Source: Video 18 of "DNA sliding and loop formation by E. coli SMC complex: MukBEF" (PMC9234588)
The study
The author uses single-molecule TIRF microscopy with purified proteins, no cells, to test how the E. coli SMC complex MukBEF (MukB with its partners MukE and MukF) interacts with DNA, with or without ATP.

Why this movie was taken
It belongs to the assay in which His6-tagged MukB is held on a PEG-coated glass surface by a biotinylated anti-His antibody. Linear lambda DNA (48.5 kbp) was first incubated with MukB in low salt and captured on the surface. Buffer with 150 mM NaCl, MukE, MukF and ATP-Mg2+ was then flowed in. DNA is stained with Sytox orange and appears bright on black; MukB itself is not seen. This is one small cropped field. The clock at left starts at 0.0, apparently in seconds. No scale bar is visible; camera pixels were 96 nm, but the file may be rescaled.

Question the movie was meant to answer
How do the captured DNA and its attachment points on the surface behave during this wash, and when does anything change?

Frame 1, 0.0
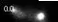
The system is a DNA molecule held on glass by MukB, the SMC subunit of the E. coli condensin MukBEF. MukB dimerises through its hinge, and its long coiled coils end in ATPase heads. The kleisin MukF bridges the heads and recruits MukE. In other work, ATP binding engages the heads and hydrolysis releases them, a cycle tied to DNA loading and unloading. MukB alone also binds DNA, largely electrostatically and best in low salt. The wash therefore challenges these contacts in two ways at once: 150 mM NaCl should weaken simple charge-based binding, while MukEF and ATP could convert, stabilise or release it.

At the start the DNA is still captured and unevenly distributed. Much of the Sytox-stained DNA sits in one compact, saturated focus, probably a coiled or MukB-clustered mass held at one or more anchors. Fainter DNA spreads from a second, smaller bright point, partly hidden by the clock, as a broad haze toward the focus. That blur suggests slack DNA fluctuating between or beside attachments rather than a taut strand. The dim signal between the two suggests they belong to one molecule, but two neighbouring DNAs are possible. MukB is unlabelled, so attachment points are only inferred from where DNA stays put.

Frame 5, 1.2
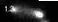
The DNA stays held at two places while the slack between them writhes. By 0.3 s a continuous curved strand joins the small bright point to the large focus, which strengthens the case for one molecule doubly attached, although touching neighbours remain possible. The strand bows to one side until about 1.0 s, then lies straighter, on the other side of its earlier path, at 1.2 s. Such reversal within a fraction of a second fits thermal motion of a loose polymer, perhaps stirred by flow, better than steady stretching or motor-driven reeling.

The smaller point barely moves, so it is probably a firm MukB anchor. The large focus stays in place overall but shrinks, sends out a short projection at 1.0 s and broadens again, so it is probably loose coil around an anchor rather than a rigid cluster. Faint DNA beyond it at 1.2 s may be a free tail. Neither attachment has visibly released, and the frames cannot tell whether MukEF and ATP have arrived.

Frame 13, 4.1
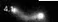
The two attachments hold while the DNA between them keeps swinging freely, so its path is set by thermal motion of slack polymer rather than by progressive MukBEF action. The strand bows to one side at 1.8 and 2.3 s, takes an S shape by 2.8 s, lies on the opposite side at 3.7 s and bows back by 4.1 s. Two opposite bends at once are hard to explain by uniform flow drag alone. The whole middle sweeps sideways without a fixed point, so no lasting MukB contact is evident there. The ends stay about equally far apart.

The large focus becomes rounder and usually smaller than at 1.8 s, while the strand looks brighter at 3.7 s. Some coiled DNA may have slipped into the span, but saturation and movement through the TIRF depth could also change brightness. The smaller end dims around 1.8–2.3 s and brightens again, probably as loose DNA near that anchor fluctuates. The possible tail beyond the focus appears only intermittently. No release or steady compaction is visible.

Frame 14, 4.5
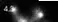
The DNA remains held at both ends, but its span now swings out farther and carries a dense patch, probably because slack has moved out of the large coil. From 4.1 to 4.3 s, within a single frame step, the shallow bow deepens into a V that reaches the edge of the field. The ends stay about equally far apart, so the visible path is longer. Meanwhile the large focus shrinks and a faint haze spreads beside it, as expected if coiled DNA there is loosening around an anchor that still holds.

The dense patch lies mid-span, nearer the smaller attachment. It may be a passing fold of loose DNA, or a segment dipping closer to the glass where TIRF excitation is stronger. A MukB-bound cluster is also possible, but one frame cannot show lasting contact. Flow could be pushing the slack sideways. Nothing here requires ATP-driven MukBEF activity, and neither attachment has released.

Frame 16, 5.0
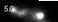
The slack DNA recoils from its wide excursion while both attachments hold, so the deep V was a reversible fluctuation rather than the start of release. By 4.6 s the span has drawn back to a shallower bow and the large focus has swelled, as expected if loose DNA moved back into the coil around that anchor. Saturation prevents measuring how much returned.

The dense mid-span patch has spread out by 4.6 s, which weakens the idea of a stable MukB-bound cluster there. At 5.0 s another dense stretch lies closer to the smaller anchor, probably a new transient fold or a segment nearer the glass. The DNA between it and the focus is now only a faint haze. That part has probably risen out of the TIRF layer or blurred by fast motion; a break is possible, but neither side has clearly recoiled to its anchor. Faint DNA again lies beside the focus at the field edge, possibly the free tail. Progressive MukBEF compaction is still not evident.

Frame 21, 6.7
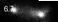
The DNA stays held at both ends while its coil changes shape and then loosens, and the span proves not to have broken. By 6.1 s a continuous bowed strand again joins the smaller anchor to the large focus, so the faint gap at 5.0 s was probably DNA out of the TIRF layer or blurred by motion.

The coil is broad at 5.7–6.1 s. At 6.4 s it has withdrawn from the side facing the span and stretches instead toward the field edge, where it merges with bright DNA; its total signal hardly changes, so this is DNA shifting around the contact rather than leaving it. Only by 6.7 s is the coil clearly smaller, with haze on both sides, as expected if loose DNA has spread out. Its far edge moves little through this, so the firm MukB contact may lie toward that side. Beyond it, DNA swings from the field-edge side at 6.4 s to the other at 6.7 s, strengthening the case for a free tail.

The span is again only haze, while the smaller anchor is compact and stationary. Release of one strand cannot be excluded, but earlier fading reversed. Loosening of the coil argues against steady MukBEF compaction here; whether salt is weakening contacts within it remains a guess.

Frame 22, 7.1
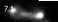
The DNA draws slack back into the coil while both MukB attachments hold, so the loosening at 6.7 s was reversible and was not the start of release. At 7.1 s a bowed strand again links the smaller anchor to the large focus. This second recovery from haze argues against a break or a lost end, and fits DNA that had risen out of the TIRF layer or moved too fast to resolve.

The focus has regrown within 0.4 s, mainly on the side facing the span, while its far edge has hardly moved. That supports a firm contact near the far edge, with loose DNA gathering and spreading on the other side. Such quick refilling looks like coil fluctuation, so neither salt weakening of contacts nor MukBEF compaction needs to be invoked.

The haze beyond the focus has gone from one side, and a faint patch now lies on the other, as expected if a free tail is swinging about that anchor.

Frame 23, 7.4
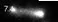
The slack DNA swings back across the line between its two attachments, and the coil at the large focus moves with it, so span and coil behave as one loose, connected polymer. By 7.4 s the bow of 7.1 s has given way to a straighter but wide and diffuse span, which suggests rapid motion within the exposure rather than DNA pulled taut.

The focus has stretched into a tapered mass pointing along the span, and its bright body has shifted slightly to the same side as the strand. Its far edge still hardly moves, again placing the probable MukB contact there. DNA is probably passing between coil and span, though saturation and TIRF depth hide how much and in which direction.

The smaller anchor holds and the ends are no closer, so neither release nor MukBEF-driven shortening is visible. The patch beyond the focus has nearly faded, consistent with a free tail still fluctuating.

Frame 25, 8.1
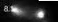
The slack DNA now gathers at the smaller anchor while the coil at the large focus empties, the reverse of the refilling seen at 7.1 s. At about 7.7 s the focus still tapers into a bowed, fading span. By 8.1 s it has drawn into a compact round spot, and a dense plume extends from the smaller anchor toward it. DNA has probably passed through the span from one end to the other, which would mean that MukB contacts in the coil hold only part of it and leave the rest free to slide or unfold.

Only faint haze remains between the ends. The strand could have detached at the focus and recoiled toward the smaller anchor, but a similar pattern at 5.0 s reversed, so release is unproven; a returning strand would argue against it. The far edge of the focus stays put and faint DNA persists beyond it, so that contact still holds. Gathering at alternating ends fits fluctuation better than one-way MukBEF reeling.

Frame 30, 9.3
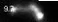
The strand proves intact: slack that had gathered at the smaller anchor returns toward the large focus, and both attachments hold. The possible detachment raised at 8.1 s is therefore unlikely. DNA first packs more densely against the smaller anchor, as a faint arch to the focus reappears by about 8.3 s. That mass then disperses, and by about 9.0 s a continuous strand bows to one side. The bow deepens at 9.3 s, then flips across to the opposite side by the next frame, printed about 9.7, with no steady sideways direction that flow alone would impose.

At 9.7 s the span is uneven: a thick, bright arm leaves the focus and bends sharply into a thin strand leading to the smaller anchor, now small again. The arm is probably coiled or folded DNA spilling from the focus; a MukB-bridged loop is possible, but only persistence would support it. The far edge of the focus barely shifts, so its contact still holds. Slack passing back and forth again argues against one-way MukBEF reeling.

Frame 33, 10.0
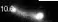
The thick arm at the large focus was a transient fold: it is gone by the next frame, near 10.1, and by 10.6 the slack DNA has swung to the opposite side. That lack of persistence weakens the idea of a MukB-bridged loop. As the arm goes, the focus broadens toward the span, so some of its DNA probably fell back into the coil, though movement out of the TIRF layer could also dim it.

The span then fades almost completely near 10.4, the deepest fade so far, leaving haze around both anchors, before a continuous bowed strand rejoins them at 10.6. As after earlier fades, this argues against a break. The focus shrinks during the fade and is larger and rounder afterwards, while its far edge hardly moves, so the coil still fluctuates around a contact that holds. Faint DNA beside it at the field edge may be the free tail. The ends are no closer, so neither release nor sustained MukBEF compaction is visible.

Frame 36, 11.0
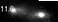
The slack DNA swings out once more and then disperses, while the coil at the large focus shrinks around a contact that still holds. The span first deepens its bow on the same side as at 10.6, growing fainter as it goes, and near 11.3 a bright stub extends from the focus into it, probably DNA spilling from the coil. By about 11.6 that stub is nearly gone and only haze links the ends, with a diffuse plume beside the smaller anchor.

The focus is now clearly smaller, having lost DNA mainly on its span-facing side, so its centre shifts slightly away from the span while its far edge moves little. Faint DNA beyond that edge swings from beside the field edge to roughly in line with the span, as a free tail would.

A break or release of the strand cannot be excluded in this frame, but similar fades have reversed. The emptying coil gives no sign of sustained MukBEF compaction; whether salt is weakening its contacts would show only if it stays small.

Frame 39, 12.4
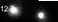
The DNA has probably lost its connection between the two anchors: the strand recoils and collects at the smaller one, the strongest sign of severing or release so far. A broad haze still bridges the ends at about 12.0. At 12.4 the DNA has pulled back into a dense plume at the smaller anchor, with only faint haze beyond it. By about 12.7 it has condensed into a large, bright, haloed mass, leaving the middle dark. Earlier fades left haze and later recovered, so a strand hidden above the TIRF layer remains possible until it fails to return.

The large focus keeps much of its DNA but becomes compact, round and somewhat smaller, losing its shoulder facing the span, so an anchor there still holds. A single intact molecule could not leave DNA at both ends without a connecting strand. The options are therefore a double-strand break, which laser illumination of dye-stained DNA causes in other work (with YOYO-1, PMC4705684), or two molecules whose MukB-mediated link let go. Salt or MukEF-ATP could favour the latter, but nothing here distinguishes them. The collapse looks like elastic recoil, not MukBEF compaction.

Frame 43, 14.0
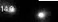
The DNA now behaves as two separate tethered pieces, so the connection between the anchors has very probably been lost. The middle stays dark from about 12.7 to 14.0, whereas most earlier fades left a linking haze and recovered within about a second.

The DNA recoiled at the smaller anchor does not stay condensed. It throws a broad plume out sideways, across the line of the old span, which lengthens to the field edge and then vanishes within a frame. Haze next spreads toward the large focus, and by 14.0 lies on the opposite side of the anchor. Swinging through such different directions is what a free-ended polymer on a single MukB contact would do, and it argues against steady flow or lasting compaction. The bright core shrinks, and total DNA signal is well below its level before the link failed. Loose ends have probably risen out of the TIRF layer or left the field, although loss of a piece is possible and saturation hides some DNA.

The large focus stays compact and anchored, with faint DNA fanning out away from the old span by 14.0. Both contacts thus outlast the separation, but a double-strand break and release of a MukB-mediated link remain indistinguishable.

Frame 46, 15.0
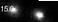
Both DNA pieces stay tethered and keep fluctuating independently, so the separation has now lasted about 2.5 s, much longer than the earlier fades. At the smaller anchor, loose DNA throws out a dense plume away from the large focus by about 14.7. By 15.0 that plume is gone and haze lies on the side facing the old span. Such a rapid change of direction again fits a free-ended polymer pivoting on one MukB contact. The bright core shifts slightly toward the large focus, probably as coiled DNA redistributes around that contact.

The DNA at the large focus loses the fan pointing away from the old span, then broadens toward it by 15.0. Its coil is therefore still loose, and the compact look after separation was not lasting condensation. Both pieces now lean toward each other across a dark gap without rejoining, which favours lost continuity over a hidden strand. Neither anchor has released, and the cause of the separation remains unresolved.

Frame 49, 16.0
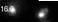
Both DNA pieces stay tethered and separate, now about 3.6 s after the link was lost, and the gap remains dark. The DNA at the large focus turns its loose part away from the old span. Its broad side facing the gap empties first, leaving a small round core near the far edge, where the MukB contact was inferred, and faint DNA appears beyond that edge. A dim, blunt lobe then extends outward and keeps nearly the same place through the last two frames. This is probably free DNA spread out from the coil, and the lobe may be a folded tail. A brief second contact with surface MukB is possible, but two frames cannot establish one.

At the smaller anchor, haze first widens toward the large focus, then shifts around the anchor and thins as the core stays put. The two pieces do not move together, which fits independent free-ended polymers better than shared flow. Neither anchor has released, and no lasting MukBEF compaction is visible.

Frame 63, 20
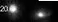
The two DNA pieces remain tethered and separate, now about 8 s after the link was lost, so a strand merely hidden above the TIRF layer is very unlikely. At the smaller anchor, the DNA reaches out with a dense patch at its far end, first leaning toward the large focus at 16.6 and then away from it by about 17.7. Between these, near 17.3, its plume sends a faint haze into the gap but does not relink the pieces. It has drawn back by about 18.3, spreads in the opposite direction near 20, and ends as a large round mass. The patch is probably the coiled free end swinging about a single MukB contact, although a passing fold is possible. Such reversals fit thermal motion better than steady flow or MukBEF compaction.

At the large focus, the lobe brightens at 16.6, softens at 17.0 and is gone by about 17.3. It kept nearly one direction for well over a second before leaving, so a brief second surface contact is still possible, but a lasting one is not. The core rounds up, then shrinks as haze spreads to both sides. Both contacts outlast the break, so the wash has not visibly released either; its cause remains open.

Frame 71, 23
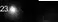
The DNA at the large focus has very probably come off the surface, the first clear loss of an attachment. Its coil is large and round near 21, shrinks by about 22 and sends a plume toward the field edge. It partly recovers near 22.7, then dims, with haze around it, at 23.0. Its core stays nearly in place until it vanishes within a single frame, by about 23.3. This looks like a coil loosening and refilling around a few remaining contacts, followed by abrupt loss of the last. The very faint haze left there may be departing DNA.

Bleaching or defocus is unlikely, because DNA at the smaller anchor remains bright. That piece throws plumes to opposite sides and draws back around a contact that still holds, so the two anchors differ in lifetime under the same wash.

Salt-weakened MukB–DNA binding or MukEF-ATP-driven release could explain the loss. So could MukB detaching from its antibody, or DNA cleavage beside the anchor; unlabelled MukB leaves these unresolved.

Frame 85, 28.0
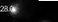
The large-focus DNA has stayed away for about 5 s, so its loss at 23 was real detachment rather than a brief excursion above the TIRF layer. A broad, very faint cloud appears near the vacated site at about 26.0–26.3 and has gone by 27. It may be unattached DNA drifting above the surface. Nothing is recaptured at that site, though whether MukB remains there cannot be seen. A faint patch at the field edge persists or recurs after the focus has gone, so some of the edge signal I read as its free tail may instead have been neighbouring DNA or a small remnant.

The DNA at the smaller anchor still holds and keeps fluctuating. It gathers into a large, bright mass near 24, throws a plume to one side of the old span near 25, then to the other within the same second, and draws back by about 26. By 27.3 a long plume leaves the core dim, but at 28.0 the core is bright and compact again. The spreading is therefore reversible, fitting a free polymer on a surviving contact rather than release or lasting MukBEF compaction.

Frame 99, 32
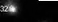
The surviving DNA stays on its contact at the smaller anchor, about 9 s after the other piece detached, and its free part keeps coiling and unfolding. Haze first lies on the side of the anchor away from the lost focus. The DNA then gathers into a large, dense mass near 30, shrinks back to a small core with a faint plume near 31, and holds a denser patch out to one side of the anchor near 32. Within that same second the patch is gone and haze lies on the other side. The core hardly moves through this, so one firm contact, or a tight cluster of contacts, probably holds a mobile polymer.

The mass near 30 repeats the swelling seen near 24 and disperses as quickly, which argues against stable MukBEF compaction. The site of the lost focus stays empty. The faint patch at the field edge weakens, fades and faintly returns, which fits neighbouring DNA or a remnant. Salt and any MukEF-ATP present have not visibly released this last attachment.

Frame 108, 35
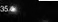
The surviving DNA stays on its contact at the smaller anchor, now about 12 s after the other piece detached, and its free part still sweeps around that point. The haze of clock 32 gives way near 33 to a plume on the opposite side, leaning toward the lost focus. The DNA then draws in to a compact core by 34.0. Near 34.7 the core dims as a plume spreads away from the lost focus, but it is bright again by about 35.3. Dimming with an outward plume preceded the detachment at 23, yet here it reverses, so dimming alone does not predict release.

The total DNA signal around the anchor nevertheless stays low from about 33.3 to the end, roughly a third below its level over the preceding seconds and longer than earlier dips. Loose DNA may have left the TIRF layer or the field, part of it may have been lost, or dye may have bleached or dissociated. The core itself still holds.

A very faint, broad haze appears away from the anchor at 34.3, peaks near 34.7 and weakens without quite clearing by the end. It may be unattached DNA passing above the surface, and nothing is visibly captured. The patch at the field edge still comes and goes. Neither release nor lasting MukBEF compaction is visible.

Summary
MukB, the SMC subunit of MukBEF, is held on glass by an antibody and captures DNA, leaving the rest of the polymer free to move. The wash brings salt, MukEF and ATP, which could weaken, convert or release those contacts; in other work MukE and MukF hinder simple MukB–DNA binding (PMC4937444). MukB and the arrival of buffer are unseen.

From 0 to about 12 s, DNA stayed held at two places, a small anchor and a large coiled focus, about 2.7 µm apart if pixels are 96 nm. That is far less than the roughly 16.5 µm contour of lambda DNA, so much slack is expected if this is one full molecule. The strand between them bowed, flipped sides and faded, but returned each time (6.7 to 7.1, 10.4 to 10.6). Slack gathered at either end and dispersed, as thermal motion would produce. Between 12.4 and 12.7 the link was lost, and DNA collected at the small anchor. Both pieces then fluctuated separately across a dark gap (16.0), with total DNA signal about a third lower. The large-focus DNA vanished within one frame, between 23.0 and 23.3, and did not return. The other piece remained tethered at about 35.6, though dimmer overall in its last two seconds. No lasting compaction appeared.

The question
The movie answers this partly. It shows clearly that DNA between attachments is mobile while the attachment sites barely move (0.0, 6.7, 10.6). Two changes stand out: loss of the link at 12.4–12.7, confirmed by the lasting gap (16.0), and detachment of the large-focus DNA at 23.0–23.3. One attachment outlasts the recording (35.6).

The cause is unresolved. Without a visible buffer front, labelled MukB or a control here, salt, MukEF-ATP, antibody failure and light-induced DNA breakage cannot be separated. Whether this was one molecule or two linked DNAs also remains uncertain, as does the exact movie within the assay.

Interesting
1. The two contacts had different lifetimes under the same wash. They may differ in MukB number or binding mode, or one may have failed by chance. The difference is clear, its meaning a guess. Labelled MukB, counted at many anchors, with and without ATP and MukEF, would test this.

2. The link failed about 11 s before either anchor visibly released DNA. In the paper's video 17, whose conditions I do not know, a strand loses its span and only one end keeps DNA, as expected if the other end let go. Here both ends kept DNA. This could be a double-strand break, or loss of a MukB bridge between two DNAs. Separation is very likely; the mechanism is open. Laser light breaks DNA stained with YOYO-1 (PMC4705684); varying laser dose and oxygen scavenging would test this for Sytox. Two differently labelled DNAs would test bridging.

3. Slack moved reversibly between the large coil and the span, while the coil's far edge barely moved. A few contacts may hold a mostly loose coil, although saturation and TIRF depth limit this reading; I am moderately sure. Unsaturated imaging with DNA marked at known positions, alongside labelled MukB, could show whether DNA slides through the contacts or only unfolds between them.

